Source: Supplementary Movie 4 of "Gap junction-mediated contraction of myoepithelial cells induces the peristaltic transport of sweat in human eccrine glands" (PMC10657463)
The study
The authors isolate eccrine sweat glands from fresh human skin, stain them live, and film the coiled part by 3D confocal microscopy to study how it behaves under drugs that mimic or block nerve signals.

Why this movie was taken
Other glands were filmed with Acti-stain, a fluorescent phalloidin that binds actin filaments. This gland has only its nuclei stained (Hoechst 33342), with no Acti-stain, for comparison. It is in calcium- and magnesium-free PBS and receives 10 mM pilocarpine, a cholinergic agonist. Left: original nuclear image, in grey. Right: the same view as a colour overlay, by the paper's scheme with the starting image in green and the current one in magenta; where they coincide the picture is white. The paper describes myoepithelial nuclei as typically elliptical and luminal nuclei as rounded, but none is labelled here. Frames are 30 s apart; the printed clock (min:s) runs from 00:30 to 28:30. Pilocarpine was added 3 or 10 min into recordings; which applies here, and how this clock relates to it, is not stated. No scale bar is visible.

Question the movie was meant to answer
In a gland without Acti-stain, do the nuclei change position after pilocarpine, and if so, how far?

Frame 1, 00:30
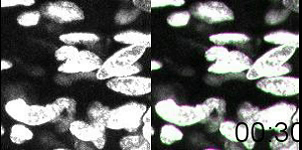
The secretory coil of a sweat gland is a tube of luminal secretory cells wrapped in spindle-shaped myoepithelial cells, which lie between the epithelium and the basement membrane. From other work, acetylcholine from sympathetic nerves acts on muscarinic receptors and raises cytosolic calcium, driving secretion by luminal cells and actomyosin contraction in myoepithelial cells; the paper adds that gap junctions coordinate that contraction. Pilocarpine mimics the nerve signal. Because this bath lacks calcium, any response would probably lean on calcium released from internal stores. Phalloidin can stabilise actin filaments, so a gland without it tests whether movement occurs when actin is left unlabelled. Hoechst shows only DNA, so nuclei must serve as passive markers of pull within the tissue.

The gland is essentially in its starting configuration. Long, smooth elliptical nuclei, several lying roughly parallel and one crossing obliquely, probably belong to myoepithelial cells stretched along a common axis; the rounder, clustered nuclei are probably luminal, though overlap and tilt make some ambiguous. Current and starting nuclei coincide almost everywhere, with only thin fringes at their margins, so there is no clear contraction yet. Whether pilocarpine has already reached these cells cannot be told.

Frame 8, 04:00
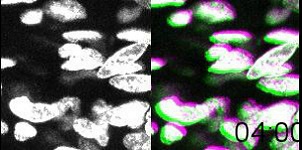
The gland tissue is being carried slowly, mostly as a unit, and this is not yet clear evidence of myoepithelial contraction. Elongated and rounded nuclei move the same way, by about a third of a long nucleus's width. They first move mainly across the long axis of the parallel nuclei, by about 02:00, then increasingly along it. Their shapes and most of their spacings are preserved, as expected if nuclei ride passively with their cells.

Local shortening should instead draw nuclei together or move them by differing amounts. One exception is the oblique elongated nucleus: its lower tip barely moves while the neighbouring cluster advances toward it. That cell is perhaps anchored differently or in another layer, so the motion is not perfectly rigid.

The steady creep could reflect tension from a contracting part of the coil out of view, but settling, flow from drug addition or stage drift would look similar. With the pilocarpine time unknown, its onset by 01:00 cannot be attributed to the drug.

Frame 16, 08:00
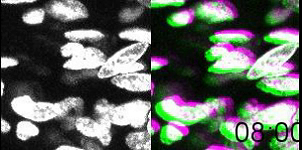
The gland wall is still creeping as a nearly intact sheet, more slowly than before, with no burst of shortening to mark a myoepithelial contraction. Over four minutes most nuclei advance gradually by about a fifth of a long nucleus's width, mainly along the parallel axis, as their sideways movement fades. Elongated and rounded nuclei still travel together and keep their shapes and most of their spacing, so the tissue is being carried rather than locally squeezed.

The oblique nucleus again moves less than half as far as the neighbouring cluster, which presses further into its outline. That persistent lag supports some sliding or shear between cells or layers, probably from different anchorage, although uneven passive drag could also produce it.

A decelerating creep suits settling or viscoelastic relaxation, but a weak sustained pull from elsewhere in the coil remains possible. If the clock began with recording and pilocarpine came at 10 min, all of this precedes the drug; if at 3 min, no abrupt acceleration has followed.

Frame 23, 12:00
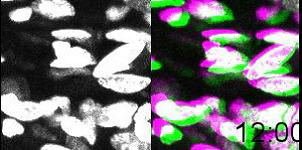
The gland now responds abruptly, in a way that fits myoepithelial contraction. Along the parallel axis nuclei barely move until 10:00, though by then they have slipped back sideways by about a sixth of a nuclear width. By 10:30 the tissue has reversed its earlier creep and is back near its starting position along this axis. It is fastest in that first half-minute, about a quarter of a long nucleus's length per minute, and still moves at just under half that rate by 12:00. In all, most nuclei travel about a third of a length. This timing favours pilocarpine at 10 min, which would make the earlier creep pre-drug drift.

Elongated and rounded nuclei move together without converging, while the sheet turns by a few degrees, so this patch is probably being towed and swung by contraction elsewhere in the coil rather than shortening itself. A jolt from adding the drug could explain the first jump, but less easily the continued travel.

The oblique nucleus moves less than half as far, and the cluster now draws away from it, supporting shear between differently anchored cells. Its interior also brightens from mottled to saturated, as do several neighbours, probably because the tissue has shifted in depth, rather than a change in DNA.

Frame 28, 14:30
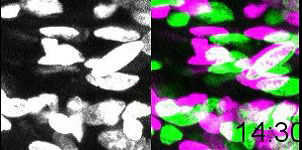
The gland keeps being pulled in the same direction, which makes a sustained myoepithelial contraction after pilocarpine more likely and a one-off jolt from adding the drug less so. Most nuclei travel another third or so of a long nucleus's length along the parallel axis, ending about half a length from their starting positions. The pull is steady: nuclei advance about an eighth of a length per minute throughout, close to the pace reached by 12:00, with no pause or burst. They also drift slightly sideways. This constancy suggests a maintained tension, or a steady drag, rather than pulses of contraction.

Elongated and rounded nuclei keep their spacing both along and across this axis within measurement limits, so this patch is still being towed rather than shortening itself.

The oblique nucleus moves only about a fifth as far. A neighbouring nucleus disappears from one side of it and a tip emerges on the other, probably the same nucleus sliding past. The oblique cell therefore probably lies in a separate, more firmly held layer, and the earlier "pressing" was likely overlap between layers.

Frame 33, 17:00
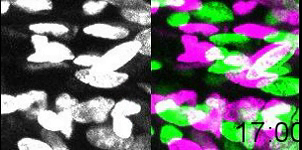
The gland is still being pulled the same way and as steadily as before, as a sustained (tonic) myoepithelial contraction elsewhere in the coil would do. Most nuclei advance at an even pace, only slightly slower than in the preceding minutes, covering about a quarter of a long nucleus's length, and now lie about three-quarters of a length from their starting positions. They also drift sideways by roughly a quarter of a nuclear width, so the pull is not exactly along their shared axis.

Elongated and rounded nuclei again keep their spacing both along and across the axis, so this patch shows no local shortening or narrowing.

The oblique nucleus moves only about a fifth as far, while the nucleus emerging beside it keeps pace with the others, supporting one layer sliding past another. Stage drift alone would carry both layers equally, so it cannot explain this. Continued settling or flow dragging a loosely held layer remains possible. Actin labelling is clearly not required for large nuclear displacement, though its cause remains inferred.

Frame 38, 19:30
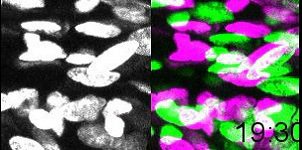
The gland wall is still being towed the same way, with no relaxation or reversal, as tonic myoepithelial contraction elsewhere in the coil would do. Most nuclei advance about a fifth of a long nucleus's length, at about three-quarters of the preceding rate, with the slowing clearest after 18:00. The sideways drift continues, and nuclei now lie about one full length along the axis, and up to one width across it, from where they started.

Elongated, rounded and dimmer nuclei, the last probably partly out of the focal plane, nearly keep pace and spacing, so the wall moves as one coupled sheet with no measurable local shortening. A peristaltic wave passing through this patch should draw nuclei together and then let them spread; neither is visible.

The oblique nucleus moves only about a third as far, while its neighbours slide further out from behind it. Because even dim nuclei travel with the sheet, this cell may be the exception, perhaps a stromal cell outside the basement membrane rather than a myoepithelial cell. Passive drag on a loosely held gland is still not excluded.

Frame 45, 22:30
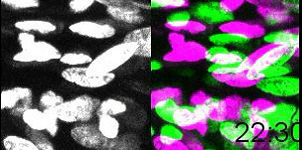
The gland wall is still being towed in the same direction, but more slowly and without recoil. A tonic myoepithelial contraction elsewhere in the coil would look like this as its pull came nearer to balance with the tissue's elastic resistance. Most nuclei travel only about a seventh of a long nucleus's length in three minutes, a little under 60% of the preceding rate. Progress is fairly even, and the sideways drift has almost stopped. In this calcium-free bath, depleted internal stores could also weaken the pull, but that is a guess. Settling or fading drag would decelerate too.

Elongated and rounded nuclei nearly keep their spacing, so there is still no measurable local shortening. A small elliptical nucleus slides clear of the oblique one, which moves only about a fifth as far, supporting the view that they overlapped in different layers. Some faint neighbours fade while a rounded nucleus brightens, so the wall is probably also shifting or rolling slightly in depth.

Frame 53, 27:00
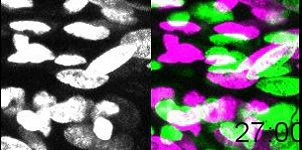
The gland wall is still being towed slowly the same way without recoil, as expected if a weak sustained pull is still working against the tissue's viscoelastic resistance. Most nuclei advance another seventh or so of a long nucleus's length, but over four and a half minutes: about two-thirds of the preceding rate, at a fairly even pace, with little sideways motion. They now lie roughly one and a quarter lengths from their starting positions. Contraction that has plateaued while the coil creeps, weakening cells, or fading drag would all fit.

Two apparently overlapping elongated nuclei keep their joint outline, so their cells are not sliding measurably. The oblique nucleus advances only about a fifth as far, while a dim neighbour slides out from behind its upper end, extending the evidence for shear between layers. Rounded nuclei travel about a tenth to a fifth farther than the elongated ones. That difference is small but has the same sign in earlier intervals and during the opposite, early creep, so the group of rounded cells probably does slide or roll slightly relative to the elongated ones. There is still no clear local shortening along the axis.

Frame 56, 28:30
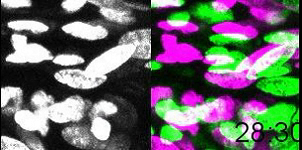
The gland wall is still being towed the same way and has not relaxed by the end of the movie. Most nuclei advance about one-twentieth of a long nucleus's length in 90 s, close to the preceding rate, so the earlier slowing has levelled off within measurement limits. A low sustained pull or passive creep would both do this.

In so short a time, differences between elongated and rounded nuclei are too small to judge, but since 10:00 some rounded nuclei have gone about an eighth of a long nucleus's length farther, so the sheet has sheared or rolled slightly as well as moved. The oblique nucleus barely moves, so the layers still appear to slide past each other.

Without Acti-stain, most nuclei therefore finish roughly one and a quarter lengths from their starting positions, so large displacement does not require labelled actin. In another gland of the paper, filmed with Acti-stain but no pilocarpine, nuclei drift by only about a tenth of their length in a similar time. The abrupt reversal after 10:00 and the long one-way travel favour pilocarpine-driven myoepithelial contraction elsewhere in the coil. However, this patch never visibly shortens, its drug time is not shown, and no unstained, untreated gland is shown beside it, so that cause remains inferred.

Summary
In the sweat-gland coil, myoepithelial cells wrap the secretory epithelium, running lengthwise along the tubule in whole-mount stains (PMC5479532). From other work, cholinergic drugs raise calcium and make them contract. Hoechst marks only nuclei, which move passively with the tissue. From 00:30 to 08:00 the wall crept slowly as a nearly intact sheet and decelerated, reaching a small fraction of a long nucleus's length. It barely moved along its axis until 10:00. By 10:30 it had abruptly reversed and was back near its start. It was fastest in that half-minute, then steady from about 12:00 to 15:00 and gradually slower to 28:30, without recoil, and it turned by a few degrees. Elongated (probably myoepithelial) and rounded (probably luminal) nuclei kept their shapes and nearly their spacing, so this patch was carried rather than visibly shortened, although rounded nuclei travelled slightly farther. One oblique nucleus moved far less, so its cell probably lies in another, more firmly held layer. Tonic myoepithelial contraction elsewhere in the coil, started by pilocarpine near 10:00, fits best. Flow, settling or mechanical disturbance after drug addition could contribute.

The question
Partly answered. The nuclei clearly change position without Acti-stain. At 08:00 starting and current nuclei still mostly overlap. At 17:00 most lie about three-quarters of a long nucleus's length away, and at 28:30 roughly one and a quarter lengths from the start. Measured from the forward position at 08:00, the reverse travel is nearly one and a half lengths. After the reversal the oblique nucleus moves only about a quarter as far. Without a scale bar, I cannot give micrometres. In the paper's other movies, nuclei drift about a tenth of their length in an untreated, Acti-stained gland, and less than a fifth in an atropine-pretreated one. Whether this movement follows pilocarpine is less certain: the 10:00–10:30 reversal matches one possible addition time, but that time is not stated here, and those are different glands. The authors read this movie as contractile motion of myoepithelial nuclei.

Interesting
1. The oblique nucleus lags throughout, while neighbours slide from behind it (14:30–28:30). The moving wall may shear against a stromal or otherwise anchored cell. I am confident of the relative motion, but not of the cell's identity. Co-staining α-smooth muscle actin and laminin, with tracking in depth, would test this.

2. Travel after the reversal slows but never recoils, and no wave of nuclear convergence passes. In another pilocarpine-treated gland of the paper, stained for actin, nuclei jump and then largely return. This could be tonic contraction against viscoelastic tissue, or passive creep of a loosely held coil. The kinetics are clear, the mechanism uncertain. Compare vehicle, atropine, a myosin inhibitor and washout, filming the whole coil, with and without calcium.

3. The long nuclei travel more than their own length, yet keep their length, and spacing along the axis does not shorten measurably. A pilocarpine-treated gland filmed at wider view moves far less uniformly, as local deformation would. Strain may here be concentrated in another segment, or these cells may not be contracting. I am fairly sure locally, though movement in depth could hide small strains. Membrane labelling with three-dimensional strain maps and calcium imaging would show which cells shorten.

